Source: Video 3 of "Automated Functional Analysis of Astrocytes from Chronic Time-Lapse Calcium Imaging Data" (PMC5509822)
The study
The authors develop software (FASP) that finds regions with their own calcium activity in time-lapse films of astrocytes and extracts their signal curves. They compare it with CellSort, an existing program made for neuronal calcium imaging.

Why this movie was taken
It shows CellSort's output on a real recording, the same one used for FASP in Video 1. The cells are cultured human astrocytes derived from induced pluripotent stem cells, expressing the calcium sensor GCaMP6 (green pseudo-colour, brighter when calcium rises) from a lentivirus, imaged by confocal microscopy three days after infection. No agonist is mentioned for this sample. Left: the input recording. Right: the same recording with outlines of the regions CellSort detected; outline colours only tell regions apart. Each panel is 512×512 pixels. The supplement states 100 frames; the general methods give a 2 s interval, not confirmed for this file. No clock or scale bar is visible.

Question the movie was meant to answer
Where and when does calcium signal change in these cells, and how do the outlined regions correspond to the areas that change?

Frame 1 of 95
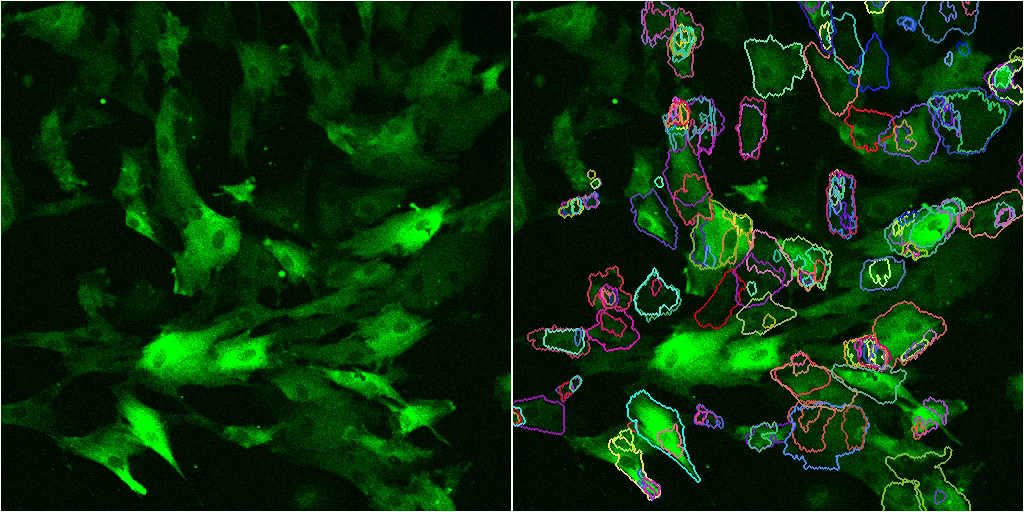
These are human astrocytes grown from induced pluripotent stem cells, a loose, overlapping layer of broad, flat cells and spindle-shaped ones with long processes. Their cytosol carries GCaMP6, which brightens when it binds calcium; the nuclei appear as darker ovals, as expected if the sensor is largely kept out of them. Astrocytes do not signal mainly by action potentials. In other work, their calcium rises come largely from IP3-triggered release from the endoplasmic reticulum, pumps then restore the low resting level, and rises can stay local, fill a cell or pass to neighbours through gap junctions or released ATP. With no agonist mentioned, any activity here is probably spontaneous.

At this moment brightness varies widely between cells, but one frame cannot separate high calcium from high sensor expression, which lentiviral delivery makes uneven. The brightest cell bodies look nearly saturated, so further rises there could be hidden.

CellSort's outlines are already drawn, presumably computed from the whole recording, so they predict where signal varies rather than mark current activity. Notably, the bright adjacent pair in the lower centre has no outline, while several dim areas do. Some single cells hold several nested outlines, which could be distinct subcellular calcium domains or one event split by the software.

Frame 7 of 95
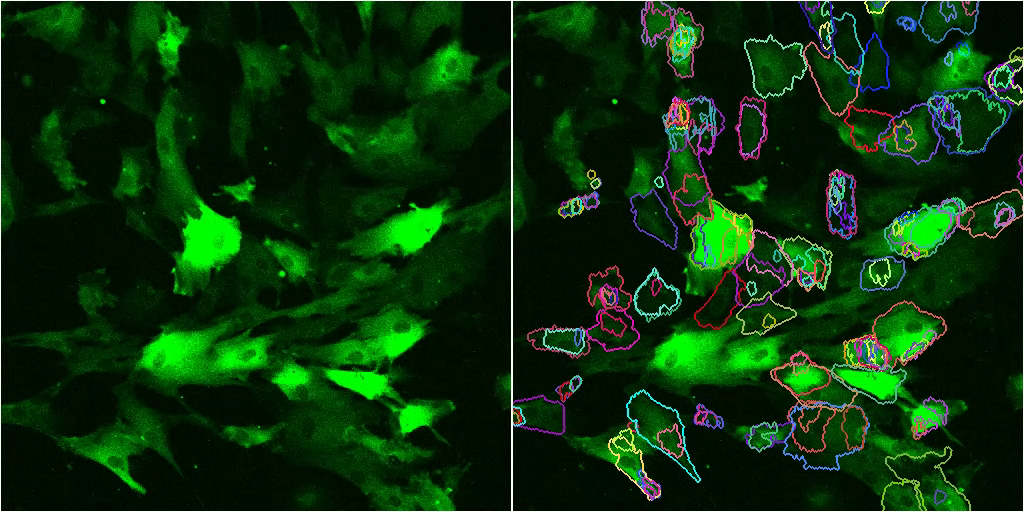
The astrocytes are firing separate calcium transients at staggered times, which shows that much of the brightness change is signalling rather than uneven GCaMP6 expression. In the large central cell, calcium rises first along its upper margin, then floods the body within about two frames and stays high. That suggests a regenerative wave, probably IP3-receptor release recruiting more release from the ER; saturation hides its peak. The large spindle cell on the right also rises from frame 2 and nearly saturates by 4–5. The spindle cell at lower left instead falls back to baseline, and a cell at the left edge flares and fades, as expected when pumps clear calcium.

In the lower-right cluster, neighbours light up one after another, the latest at its left end. This could be intercellular spread by gap junctions or ATP, but rises in distant cells at the top make coincidence plausible.

CellSort divides the central cell's single event among several outlines, yet only small outlines touch the responding upper-right cell. In the unoutlined bright pair, the left-hand cell holds steady, so its brightness probably reflects high expression or steadily raised calcium, while the right-hand cell dims by about a tenth, perhaps the end of an earlier rise.

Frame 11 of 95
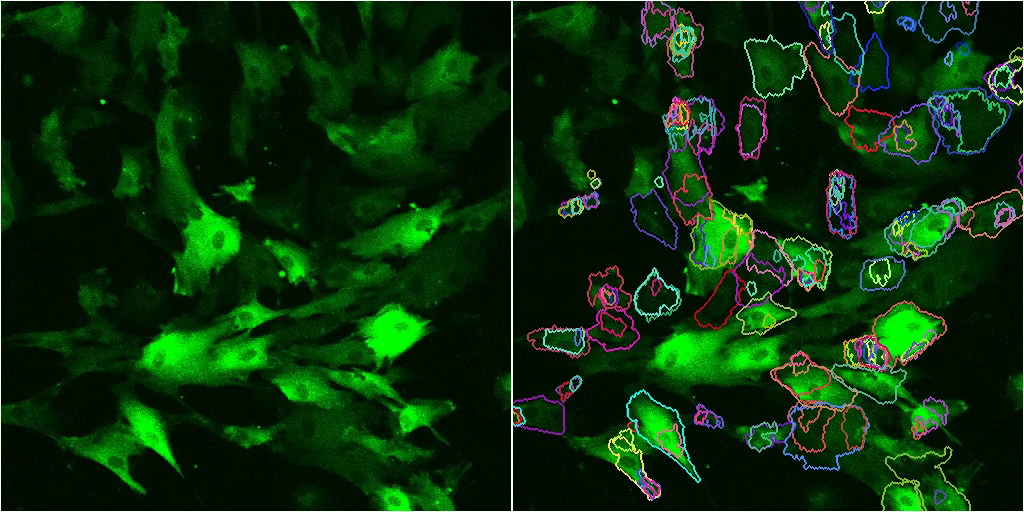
The astrocytes pass through the next stage of staggered transients: early responders clear calcium while others begin release. In the lower-right cluster, the leftmost cell lights at its upper end, fills to its opposite end within two frames, then dims by frame 11, and its triangular neighbour fades too. The larger cell above them fills more slowly, from its lower side, and is still near saturation. The central cell, which I said stays high, is now falling, probably as SERCA and plasma-membrane pumps outpace release.

In the cell above the unoutlined bright pair, release begins beside the nucleus at frame 8 and floods the whole body by 9, then starts to ease, as expected of regenerative spread from one site. A lower-left spindle cell rises again from frame 9. The pair barely changes amid these events, so no simple wave is sweeping the layer, though ATP or local coupling could still link neighbours.

CellSort's outlines fit the spindle cell and upper cluster cell well. The leftmost cluster cell's divided outline may reflect the delay within one spreading event.

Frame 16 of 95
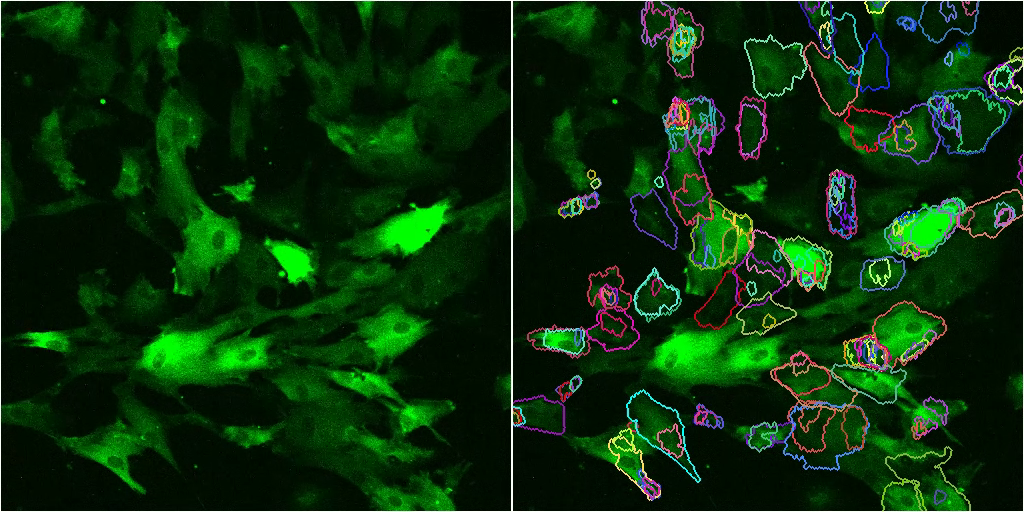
Release has moved to a new set of astrocytes while earlier responders clear their calcium. In the small cell beside the central one, calcium climbs first at the lower-right end, then fills the body over about three frames. Two frames or so after this rise starts, the large spindle cell farther right ignites and nearly saturates within two frames. Both patterns suggest regenerative ER release, probably through IP3 receptors. Their nuclei vanish in the glare, which may be saturation rather than nuclear calcium. These cells are not touching, and the spindle cell already fired about twelve frames earlier without the small cell, so its own cycle or diffusing ATP is likelier than direct coupling.

The left-edge cell flares and fades within a few frames, and a nearby spindle process then rises. The lower-left spindle cell recovers, the upper cluster cell declines more gradually, and the cell above the bright pair returns to baseline after its full rise.

CellSort's outlines capture these active cells, but several divide the small cell although its whole body ultimately responds; some may reflect its end-to-end delay.

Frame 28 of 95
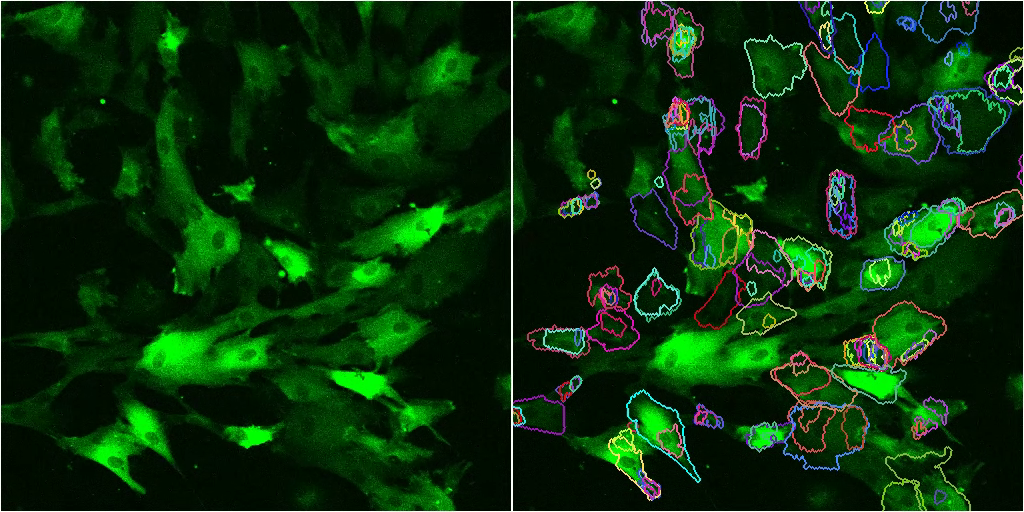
Several astrocytes now fire again, so their calcium oscillates rather than rising once. The triangular cell in the lower-right cluster ignites at frames 16–17, clears by 22 and reignites at 27–28; the lower-left spindle cell does almost the same, brightening at its upper end both times. An interval near ten frames probably reflects ER refilling and IP3-receptor recovery. In both rounds so far, the leftmost cluster cell follows its triangular neighbour by two to three frames, which strengthens the case for local coupling. The cell above the unoutlined pair floods again at 23–24, about fourteen frames after its first full event, and clears by 28.

The large spindle cell on the right begins to clear as calcium rises in the cell touching its far end, then partly brightens again. That neighbour starts at its side away from the contact. Gap junctions or ATP could link them, though one sequence cannot show this.

The elongated cell that reaches down to the central one has its own nucleus, so it is probably separate rather than a process. At its upper end calcium rises and fades over frames 18–22 without passing the nucleus or reaching the central cell. CellSort's small outlines there plausibly mark a genuine subcellular domain.

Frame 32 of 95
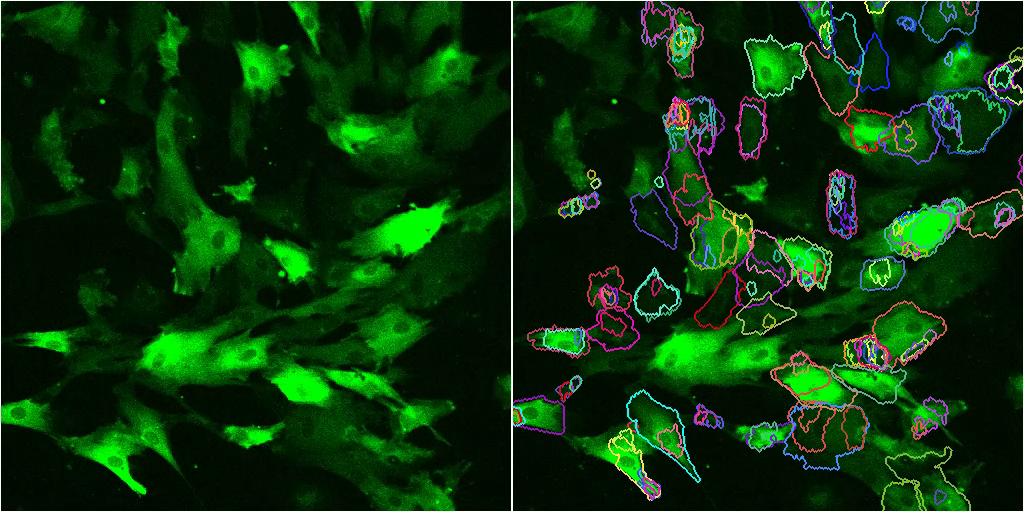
The astrocyte network goes on with staggered, repeated calcium release. The large spindle cell on the right refires fully, for the third time: calcium, still highest at its upper end at frame 28, fills most of the body by frame 30 and stays near saturation. Its rises come about thirteen frames apart.

In the lower-right cluster, the leftmost cell again follows its triangular neighbour, by about three frames. Its rise begins at its upper end, away from that neighbour, then fills the body as the neighbour clears. The repeated order favours coupling, but calcium itself is not visibly crossing the shared border; IP3 or ATP might trigger a more excitable release site, and matching rhythms remain possible.

A cell near the top rises from its middle and fills its single outline well. The broad upper-right area brightens at its left end, supporting the separate outline there, whether it marks a domain or a cell of its own. Rises at both the left and top edges, while the unoutlined pair stays steady, again argue against one sweeping wave.

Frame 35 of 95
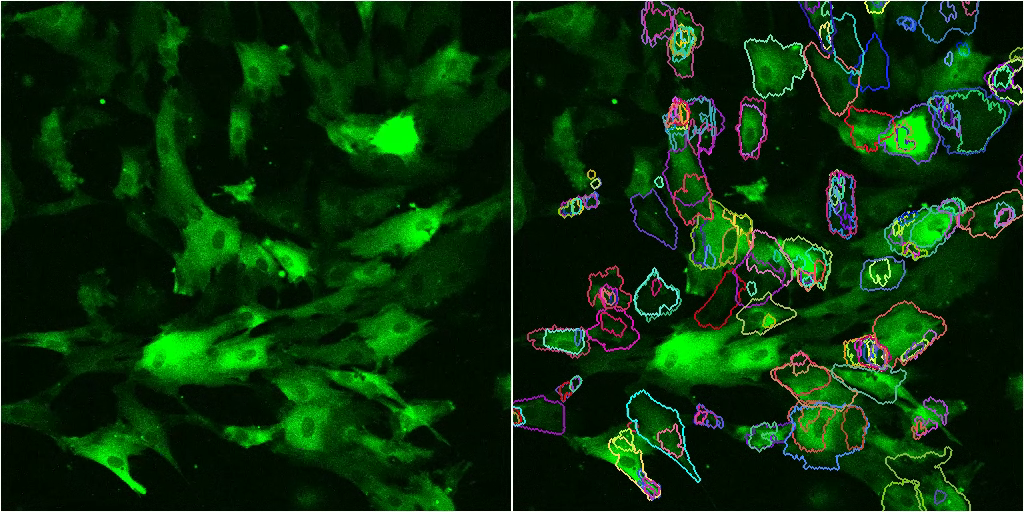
The astrocytes hand over again: cells that were active at frame 32, including the large right spindle cell, the leftmost cluster cell and the left-edge cell, are clearing calcium three frames later. Probably pumps outpace ER release as IP3 receptors close.

In the upper right, calcium fades in the left region while the region touching it starts to rise at frame 34 and nearly saturates by 35. The new signal stops at a sharp, angular edge, so these are probably two abutting or overlapping cells rather than one broad cell with a local domain; CellSort's separate outlines then mark cells.

The cell below the leftmost cluster cell also ignites as that neighbour declines. Its rise starts on the side facing that neighbour at frames 33–34 and rings the dark nucleus by 35, with the far side still dim. Gap junctions or ATP may relay both sequences. CellSort splits this rise. Meanwhile, the cell above the unoutlined pair starts its third event beside its nucleus, as before, and a dim cell between it and the central cell lights at 35 too, while distant cells brighten independently of any visible wave.

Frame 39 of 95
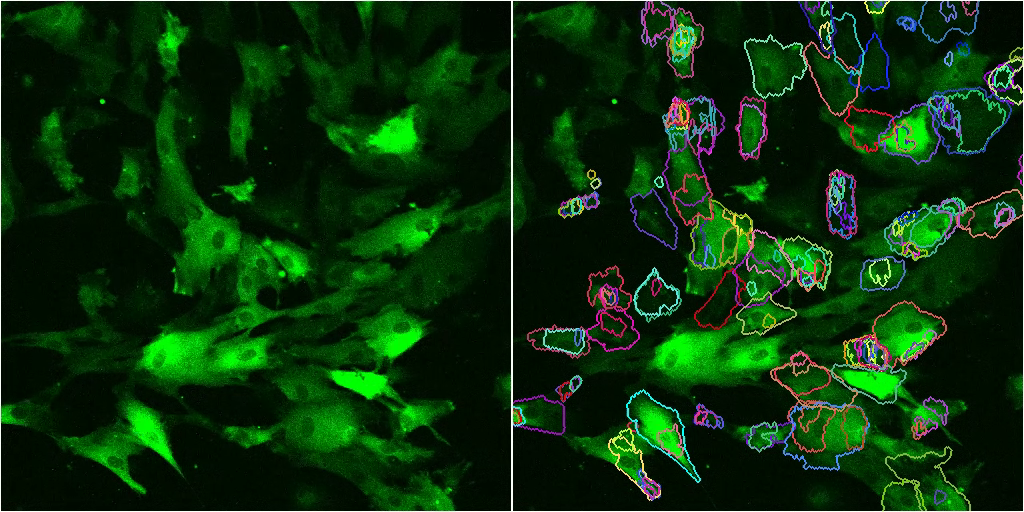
Calcium release is repeating with the same timing and starting sites in individual astrocytes. The lower-left spindle cell ignites again from its upper end at frame 37, nine to ten frames after its last rise, and the triangular cluster cell nearly saturates at 39, eleven after its own, supporting intrinsic cycles of ER refilling and IP3-receptor recovery. The upper cluster cell again starts along its lower side, slightly before the triangular cell's surge, so that surge did not trigger it.

The cell above the unoutlined pair fills by frame 36, then fades, its third full event; starts near 8, 23 and 35 make it another oscillator, with a period of about twelve to fourteen frames.

In the cell below the leftmost cluster cell, calcium crosses from the nuclear side to the far side by 37–38, leaving the origin dimmer. CellSort's divided outlines there probably capture stages of one travelling wave. A similar progression runs between two dim cells beside the central one: the upper lights at 35–36 up to a sharp edge, and the lower one at 38–39, starting at its far left margin rather than at that edge. Each has its own nucleus, so a trigger such as IP3 or ATP could pass between them.

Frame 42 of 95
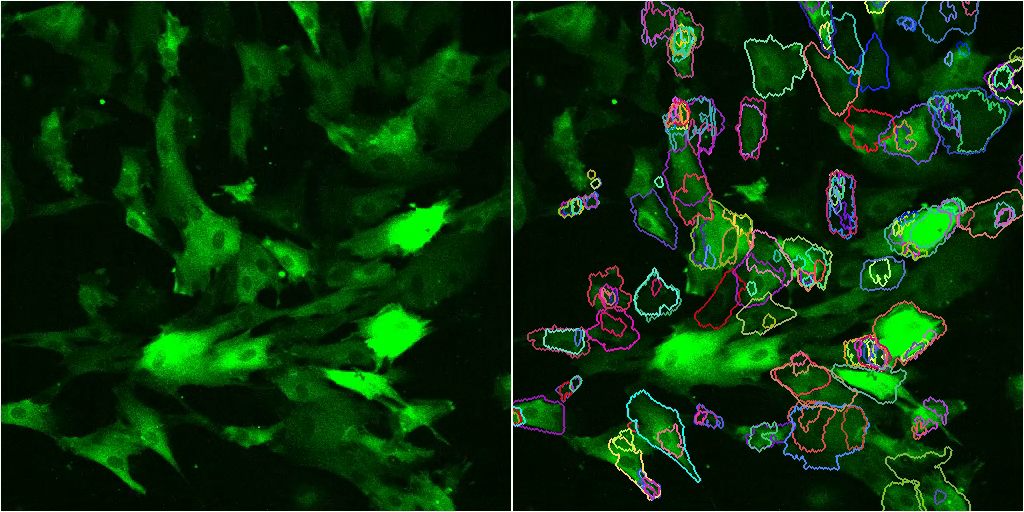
The astrocytes continue their individual cycles, and two large cells now repeat earlier release patterns. In the upper cluster cell, calcium advances from its lower side past the nucleus and nearly saturates the body by frame 41, suggesting regenerative ER release spreading from a preferred site. The large right spindle cell rises again, strongest at its upper end as before, about thirteen frames after its last full event. The lower-left spindle cell and the upper-right cell meanwhile clear, probably through SERCA and plasma-membrane pumps.

The triangular cell only starts dimming at frame 42, and its leftmost neighbour has not clearly fired, although it followed within about three frames last time. That weakens simple one-to-one coupling, though a delayed response remains possible.

Beside the elongated cell above the central one, a small cell flares at frame 40 and fades slowly, while the cell touching its upper end keeps a constant signal. Contact alone is therefore not enough to pass a transient on. CellSort outlines the flaring cell and leaves out the steady one.

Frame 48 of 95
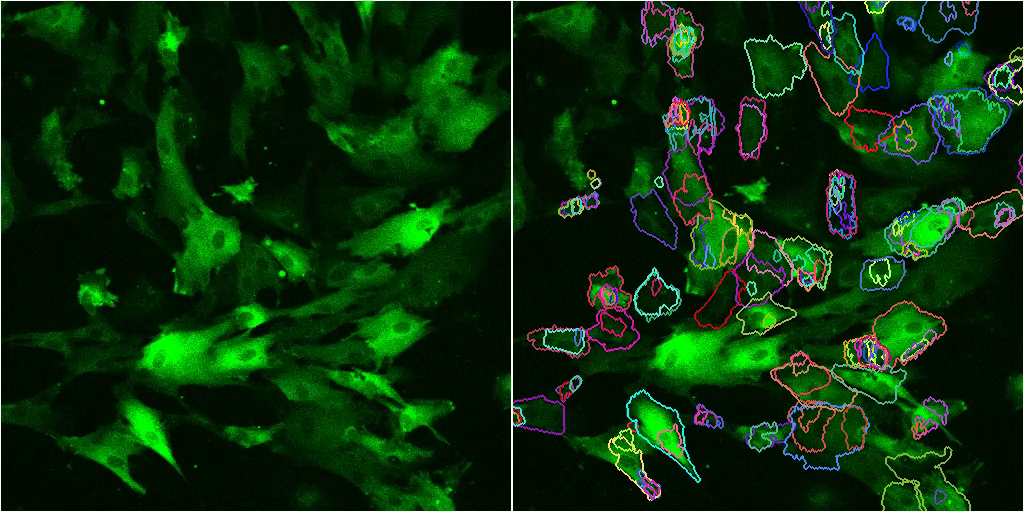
The astrocytes keep to their own rhythms while calcium travels across some cells. The lower-left spindle cell ignites at its upper end at frame 47 and fills by 48, again about ten frames after its last rise, supporting a cell-intrinsic cycle. The leftmost cluster cell does fire after all, from its upper end at frame 43, filling by 44 and clearing by 48. It still follows its triangular neighbour, but later than before, so any coupling probably biases its timing rather than directly driving it.

In the upper right, the topmost cell rises from 43. The cell below had already begun at a small patch on its left margin at 42; from there calcium passes its nucleus by 45 and reaches the far end at 47–48. The patch came first, so the topmost cell did not start this wave, though it might have helped it spread. In the large spindle cell, calcium reaches the lower part two to three frames after the body.

At 48, new release appears beside the nucleus of a cell above the unoutlined pair, on its usual cycle. CellSort encloses the lower-left cell's event well, splits the leftmost cluster cell's, and puts only small outlines on the topmost upper-right cell.

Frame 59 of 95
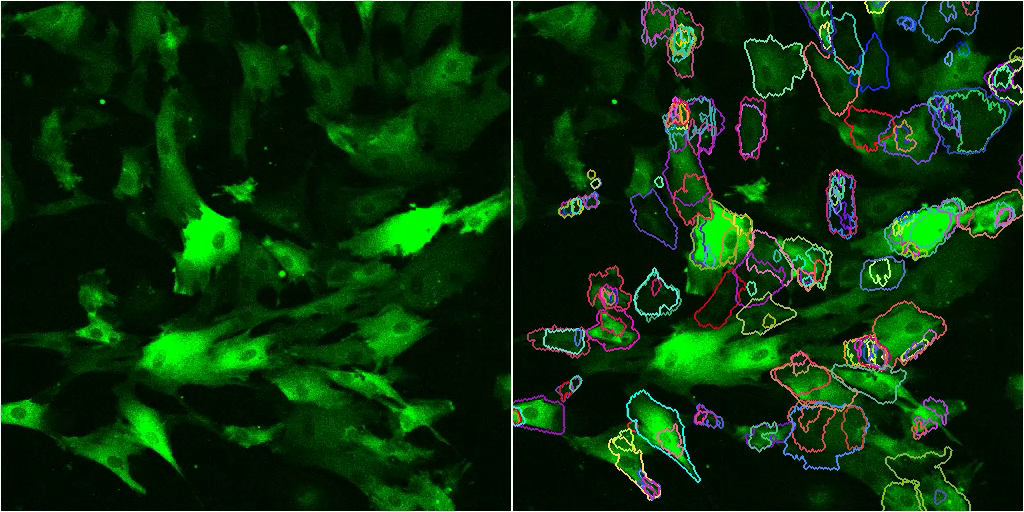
The astrocytes repeat their calcium cycles, each cell keeping its own period. The lower-left spindle cell refires by frame 57, about ten frames after its last rise, and the large right spindle cell by 55, about thirteen, again strongest at its upper end. The cell at that end lights at 55–57 too, but from its side away from the contact. The central cell nearly saturates over much of its body at 59, its first large rise since frame 7, and this time starts at its left flank rather than its upper margin, so its release site is not fixed.

The triangular cluster cell fires at 50 and clears by 55, just as its leftmost neighbour starts at its usual upper end. Their lag has grown in steps from about two frames to five, so I now favour separate, slightly mismatched rhythms, at most weakly coupled.

Above the unoutlined pair, calcium fills one cell by 49. While that cell is still bright, the lower of two dim cells above it rises from its near edge at 50, and the upper one follows by 52. Near 35–39 the upper dim cell led, so the direction has reversed; ATP or gap junctions could pass a trigger either way. CellSort encloses the triangular cell well but fragments the dim cells.

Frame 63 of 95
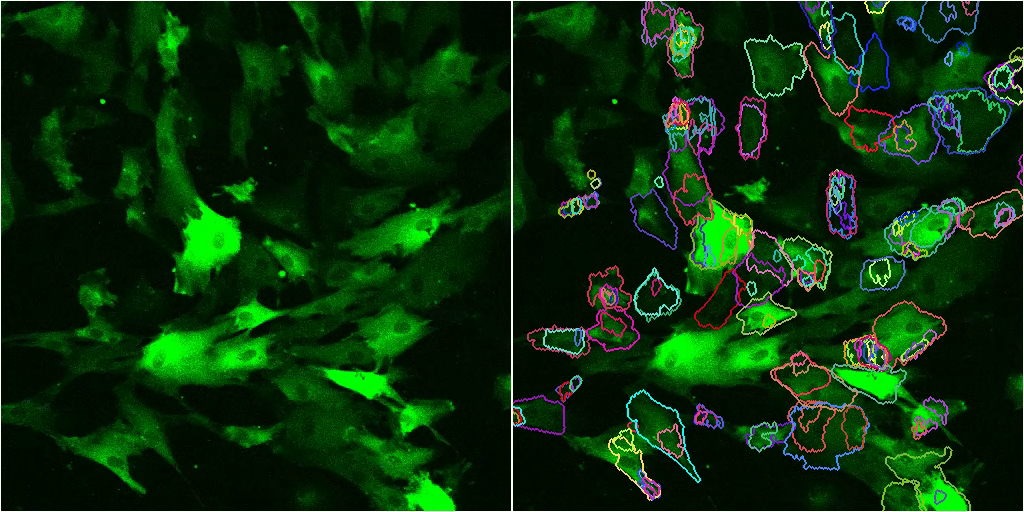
The astrocytes hand release to another set, several at familiar sites. The triangular cluster cell nearly saturates at frame 61, about eleven frames after its last event, just as its leftmost neighbour finishes clearing; their reversed phase supports separate, mismatched rhythms. Above the unoutlined pair, release starts beside one cell's nucleus at 61, fills the body by 62 and eases at 63. Its fifth full event, it keeps an interval of twelve to fourteen frames, so ER refilling probably brings this site to threshold at a steady pace. CellSort's inner outline lies near that origin.

The central cell behaves differently: calcium spreads further through 61–62 and stays high, so sustained release or entry may be balancing its pumps. The large right spindle cell and lower-left spindle cell clear.

A cell at the lower-right edge saturates by 61, but CellSort outlines it only partly. Near the top edge, a large cell starts to brighten at its upper tip by 63, next to a spindle cell that peaked at 60. That spindle cell has fired every nine or ten frames without this response, so its activity alone does not explain it.

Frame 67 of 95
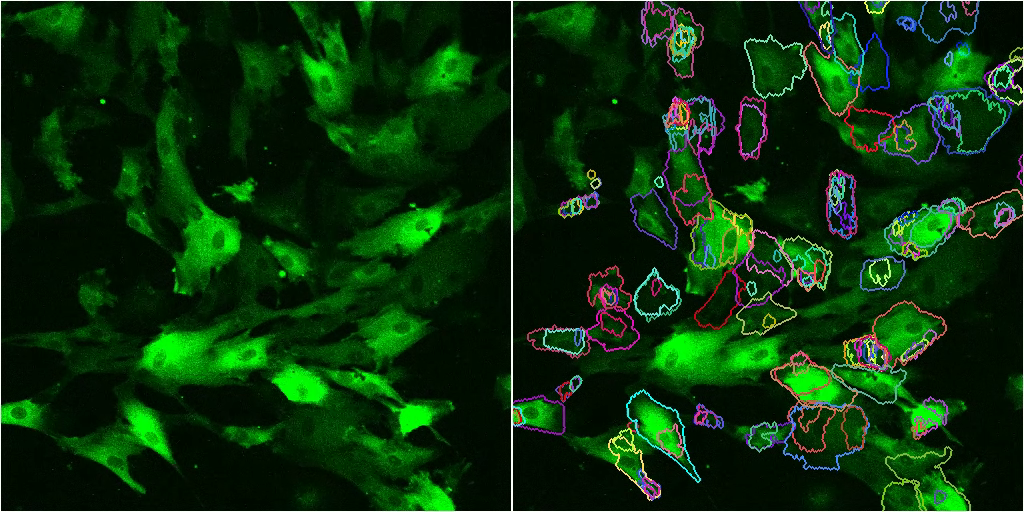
The astrocytes start another round. In the lower-right cluster, the triangular cell clears by frame 66, just as its leftmost neighbour releases calcium at its usual upper end, nearly saturating by 67. Their lag is now about six frames, a little longer than last time, as slightly different periods of about eleven and eleven to twelve frames would produce; weak coupling remains possible.

The cell touching the triangular cell's far end begins to rise at 61–62, while the triangular cell is near saturation, and is strongly bright by 65–67. ATP or gap junctions could recruit it, but it stayed quiet through four of the triangular cell's earlier events. CellSort breaks it into small outlines. The lower-left spindle cell fires again on schedule from its upper end at 66, and the left-edge cell lights with it at 67. The central cell declines only gradually, consistent with lingering release or entry slowing its recovery.

Near the top edge, the large cell that started at 63 fills by 65 within its single outline. In the upper right, the topmost cell brightens over 64–66 but the cell below stays at rest, unlike in frames 44–48, so one cell's rise does not force the other's. The topmost cell's small outlines miss most of this event.

